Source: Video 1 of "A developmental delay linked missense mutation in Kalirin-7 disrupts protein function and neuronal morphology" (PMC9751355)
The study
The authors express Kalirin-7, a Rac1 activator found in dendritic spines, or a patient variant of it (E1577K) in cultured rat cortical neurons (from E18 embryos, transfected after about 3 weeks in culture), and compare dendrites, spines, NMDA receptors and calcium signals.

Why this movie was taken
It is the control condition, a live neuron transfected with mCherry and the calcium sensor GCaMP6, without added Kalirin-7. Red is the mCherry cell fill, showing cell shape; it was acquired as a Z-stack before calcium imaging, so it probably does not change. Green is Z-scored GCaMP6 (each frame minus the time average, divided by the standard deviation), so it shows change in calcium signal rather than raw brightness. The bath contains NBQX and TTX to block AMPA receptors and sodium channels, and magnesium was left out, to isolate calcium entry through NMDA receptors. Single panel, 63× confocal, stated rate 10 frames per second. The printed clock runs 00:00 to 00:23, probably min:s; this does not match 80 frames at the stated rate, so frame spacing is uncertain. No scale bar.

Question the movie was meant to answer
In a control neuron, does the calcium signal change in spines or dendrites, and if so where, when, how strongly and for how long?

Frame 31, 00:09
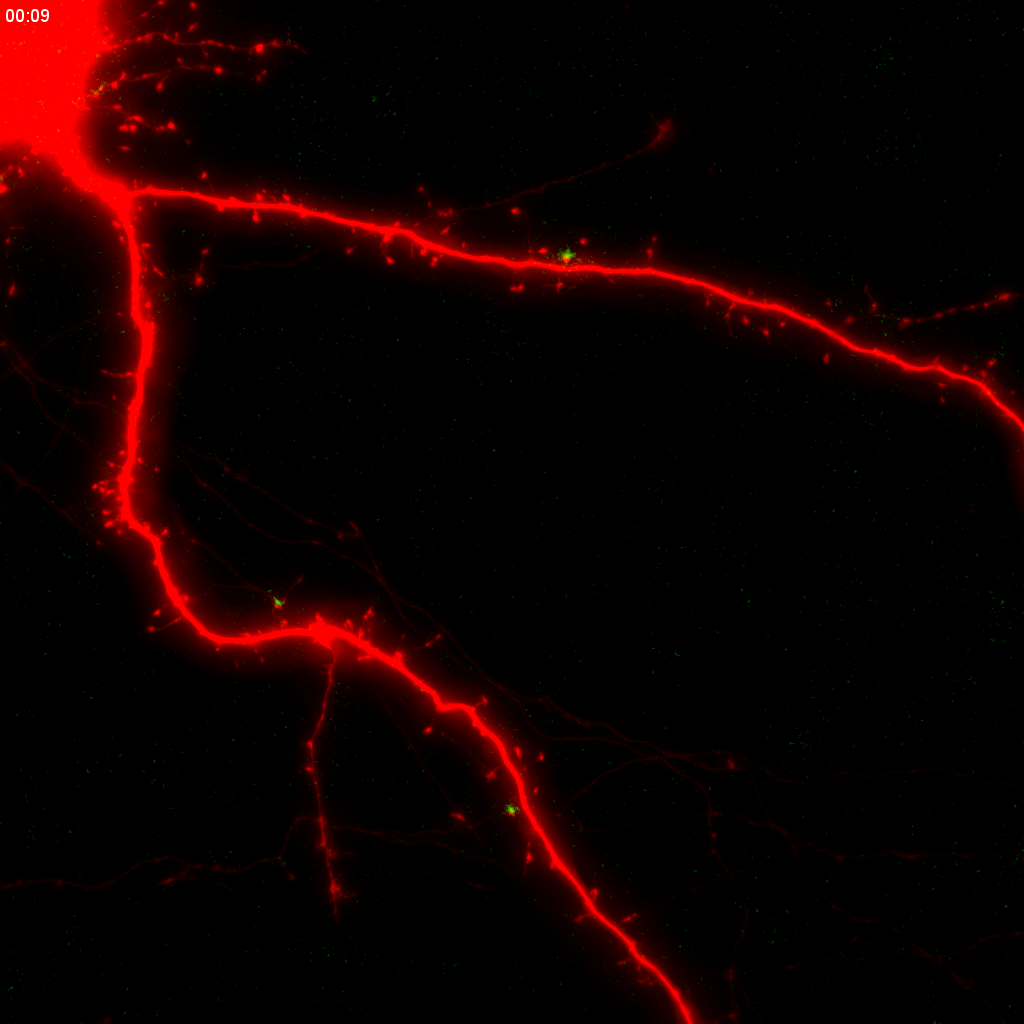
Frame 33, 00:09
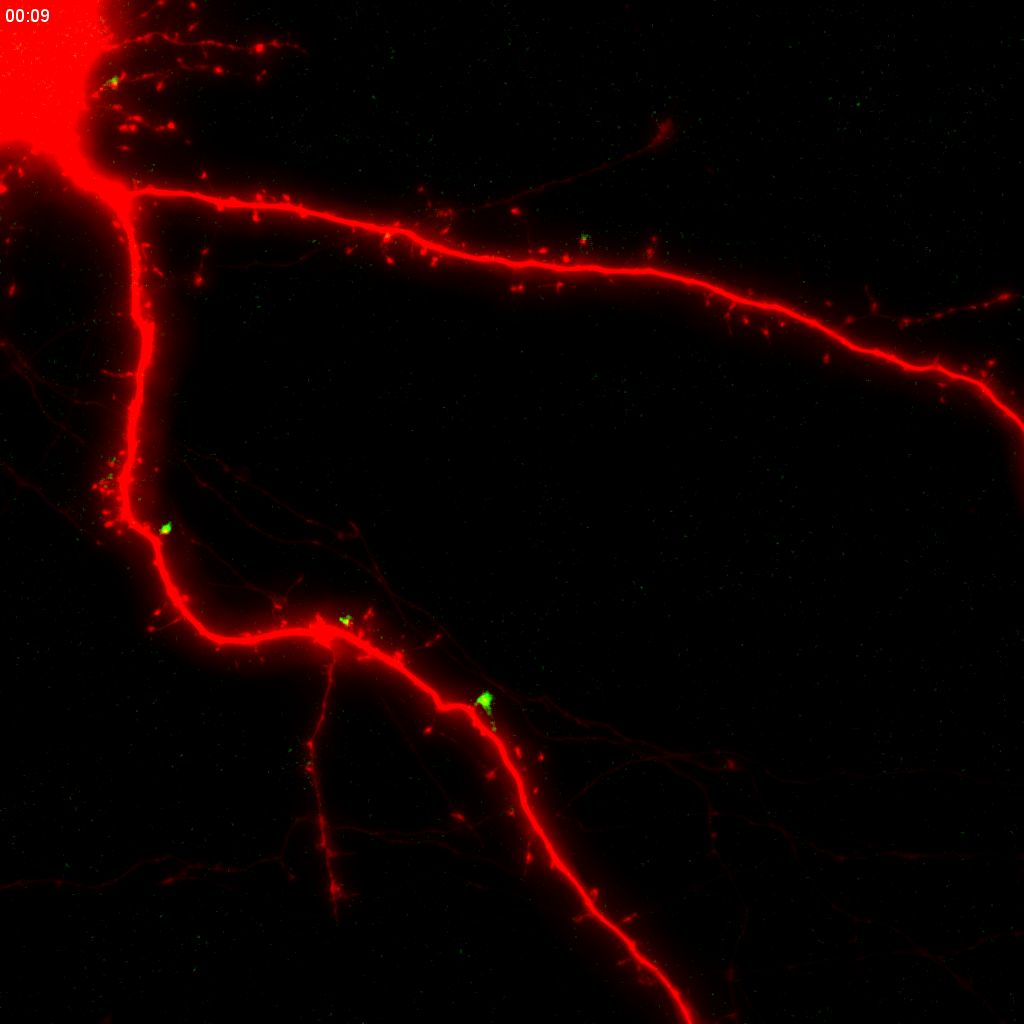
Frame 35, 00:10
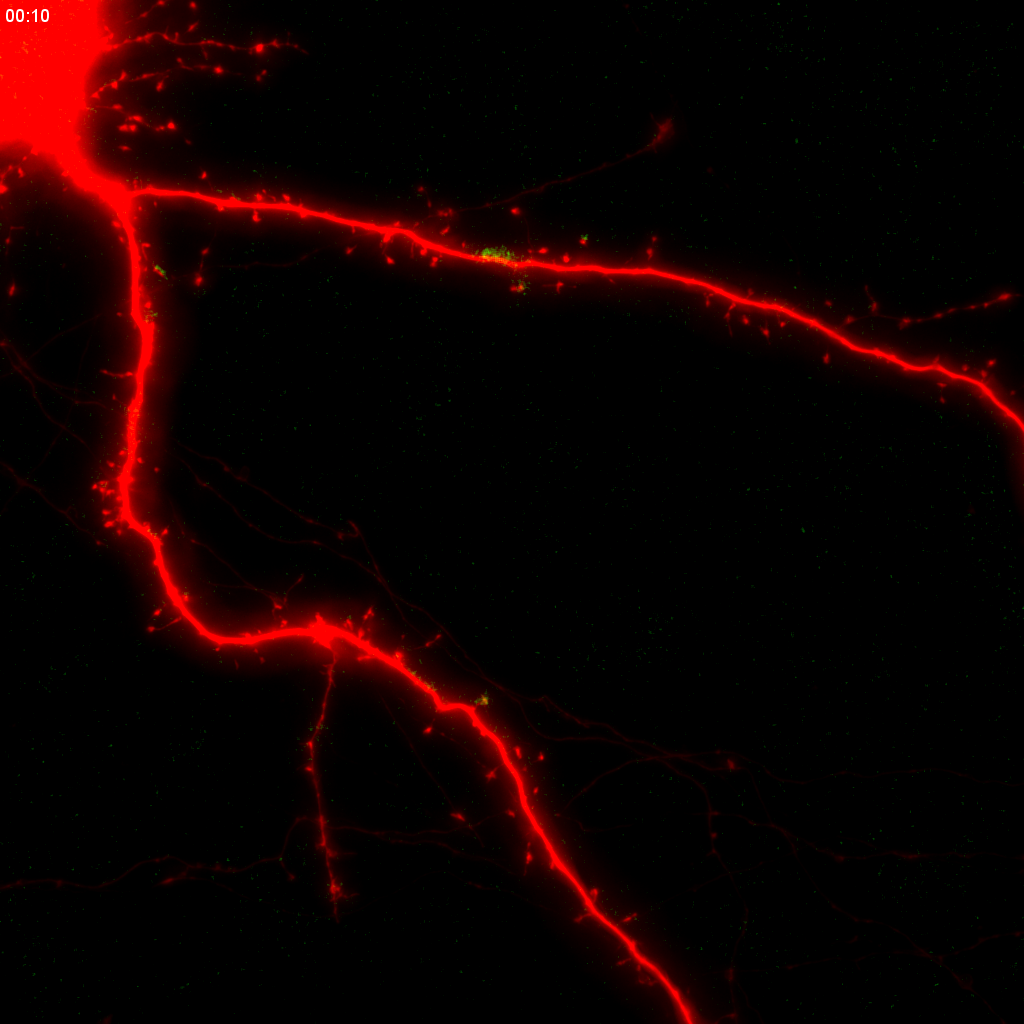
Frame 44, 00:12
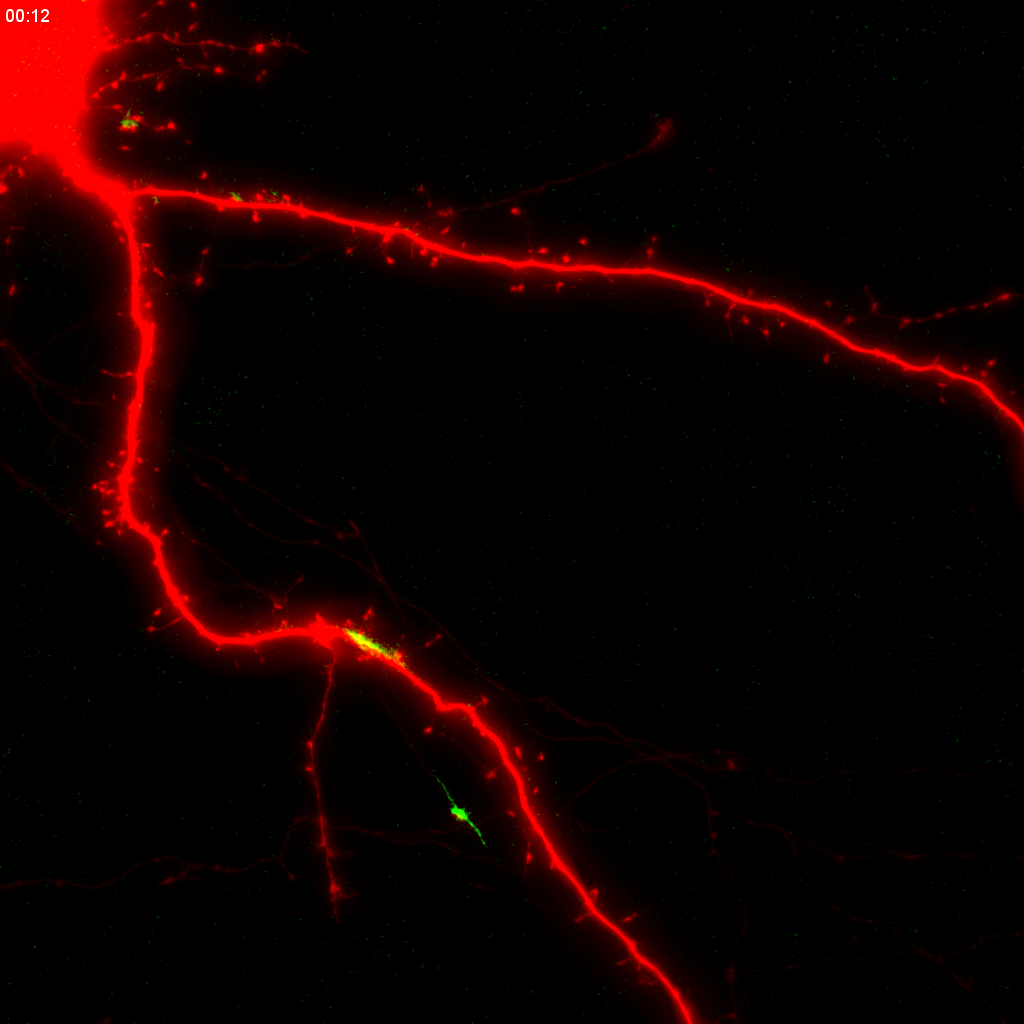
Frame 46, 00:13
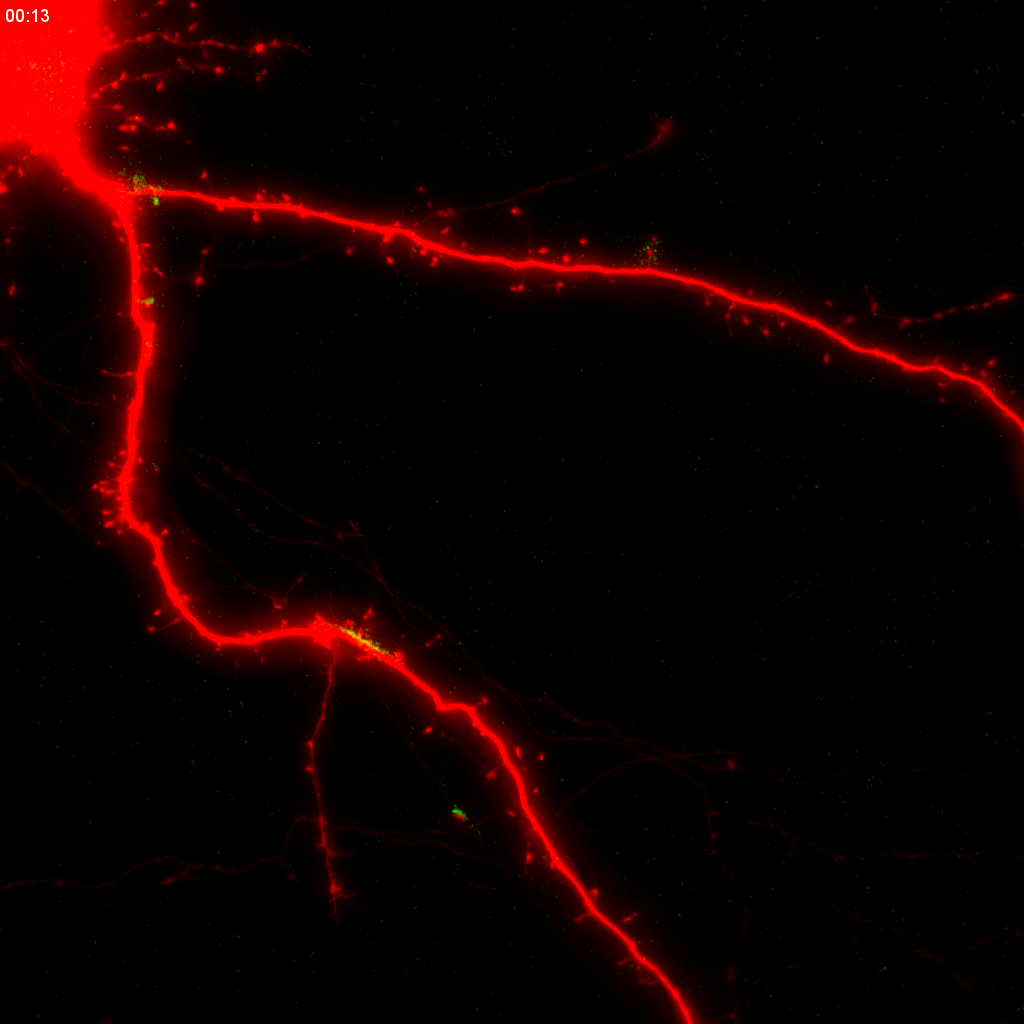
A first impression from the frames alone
Shaft calcium steps outward along one dendrite in jumps, leaving quiet gaps. Frames show a faint shaft spot past the bend (39), then two bright shaft stretches between bend and branch point together (41), then a third stretch beyond the branch point that starts weakly (43), peaks (44) and fades along its length (46). The shaft between stretches stays near its own average. Plain diffusion would fill the gaps, and a dendritic spike should light the whole branch. Inference: the order could reflect jump-like store release between ER hotspots primed by NMDA receptor calcium or IP3, local depolarisation recruiting calcium channels at favoured places, or chance shaft synapse events. A possible second outward step is the proximal segment at 55 followed by a stretch nearer the bend at 57. Direction is not uniform: the third stretch itself grew back toward the branch point.

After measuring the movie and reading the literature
Dendrite calcium 'jumps' are probably separate local events
Along one dendrite of one control neuron, three short stretches lit up with calcium within about two seconds, but this happened once, its outward order is borderline against chance, and long stretches on the other dendrites measured do not form such a sequence.

What cannot be tested comes first: this cell has no blocker arm and no raw green signal, so cause and mechanism are inference. With spikes and AMPA receptors blocked and magnesium removed, calcium events should mostly be miniature NMDA receptor responses. Most light a spine; some light a stretch of shaft, and the first reader noticed three firing outward along one dendrite.

The stretches are real: stretch 1 (frames 39-42), stretch 2 (40-42) and stretch 3 (43-47) stand far above background. At about 0.3 s per frame the episode lasts some 2.5 s.

The travelling story is weaker. It is one chain, on 1 of 7 dendrites, in 1 of 3 movies. Stretches 1 and 2 are both bright by frame 40; their order rests on one small spot. Stretch 3 starts at its far end and spreads back toward the cell body, from 620 to 591 px, while the other 6 of 7 measured stretches stay centred. The 'quiet' first gap is partly made by the display, which sets almost 98% of green pixels to black: in frames 40-41 that gap has its highest signal of the movie. The gap before stretch 3 does look quiet.

Chance gives as many outward chains of long events in 3-11% of shuffles, and more often when small events are included. The cluster was picked by eye, so this is not convincing. Equally, a single real three-step sweep would score the same, so the test cannot exclude one.

One result went against me. Small events on the six other dendrites first showed more chains and near pairs than chance (p down to 0.008). Most came from dim events early in Video 3, while its background was fading; without dim or early events the excess disappears. Re-firing of the same sites, which I would expect of fixed sources, is only suggestive (p 0.012 or 0.067 depending on the reference).

I favour separate local miniature events, perhaps loosely clustered. Hopping store release is not excluded, but nothing here calls for it, and related papers differ on stores: PMC4534843 finds dependence, PMC6541874 finds none for spine amplitude.

The source paper measures spines only; Fig 5 and Supplementary Figs 1-3 show no shaft sequence (text 10, 29, 33). Local dendritic miniature transients in TTX are published, most similarly in PMC4542315. Only the order of one cluster would be new, and it is not established. The raw 10 Hz stack, many dendrites, and store blockers against D-APV would decide.

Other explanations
1) Store release hopping between ER hotspots, about 0.09. For: no bridge before stretch 3; dantrolene and ryanodine reduce miniature dendritic transients in PMC4534843. Against: 1 chain on 1 of 7 dendrites; stretch 3 begins about 150 px beyond stretch 2 and comes back; ryanodine plus thapsigargin left spine event amplitude unchanged in PMC6541874. Untested here.
2) Correlated release at neighbouring synapses or local depolarisation, about 0.16. For: stretches 1 and 2 start within 0-2 frames; pooled small events on six other dendrites first showed an excess of near pairs and chains (p down to 0.008). Against: that excess came mostly from dim events in the first frames of Video 3, when its green background is bleaching; with peak at least 20 or frames from 16 onward it is gone (all p at least 0.12). TTX blocks spikes.
3) One continuous signal with gaps made by black level, focus or per-pixel Z-scoring, about 0.05. For: the gap between 1 and 2 rises. Against: two separate peaks; no rise before stretch 3.
4) Movement or focus drift: unlikely from local rise and decay, not excluded without raw green.

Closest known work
Nearest: PMC4542315 (Andreae and Burrone 2015, opened in passages): TTX, zero Mg, about 3 Hz imaging of GCaMP3, APV-sensitive miniature calcium transients confined to discrete dendritic regions, with kymographs. Same kind of local dendritic event; differs in age (4-5 DIV) and slower kinetics.
PMC4534843 (Reese and Kavalali 2015, opened in passages): NMDA receptor-dependent miniature transients in dendritic regions beside boutons, reduced by ryanodine and dantrolene; in physiological Mg.
PMC6541874 (2019, opened in passages): GCaMP6f, zero Mg, TTX, 19-22 DIV; events isolated in spines without dendritic rise; store blockers had no effect on amplitude. Differs because here some events occupy the shaft.
PMC6045568 (abstract only): modelling of store-based waves.
What is left as new: only the outward order of one cluster, which is not established. None of the passages read reports such an order; I did not read these papers in full.

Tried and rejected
First trace failed (contact-sheet coordinates), redone in a check. Random-time and permuted-time order tests. Positive controls: a full synthetic sweep gives 10 chains against 1 observed; an embedded three-step sweep gives at least 1 chain always but at least 2 in only 36%; a four-step sweep at least 3 always. Same chain test on six other dendrites, with a follow-up removing dim and early events after it went against my reading. Site recurrence. Gap signal by non-zero pixel fraction. My first draft said the other dendrites form no such chain; that holds for long events only and is corrected here. No pixel size, so no speeds. Could not be run: raw 10 Hz green, blockers, spine-led onset. Searches found no closer paper.

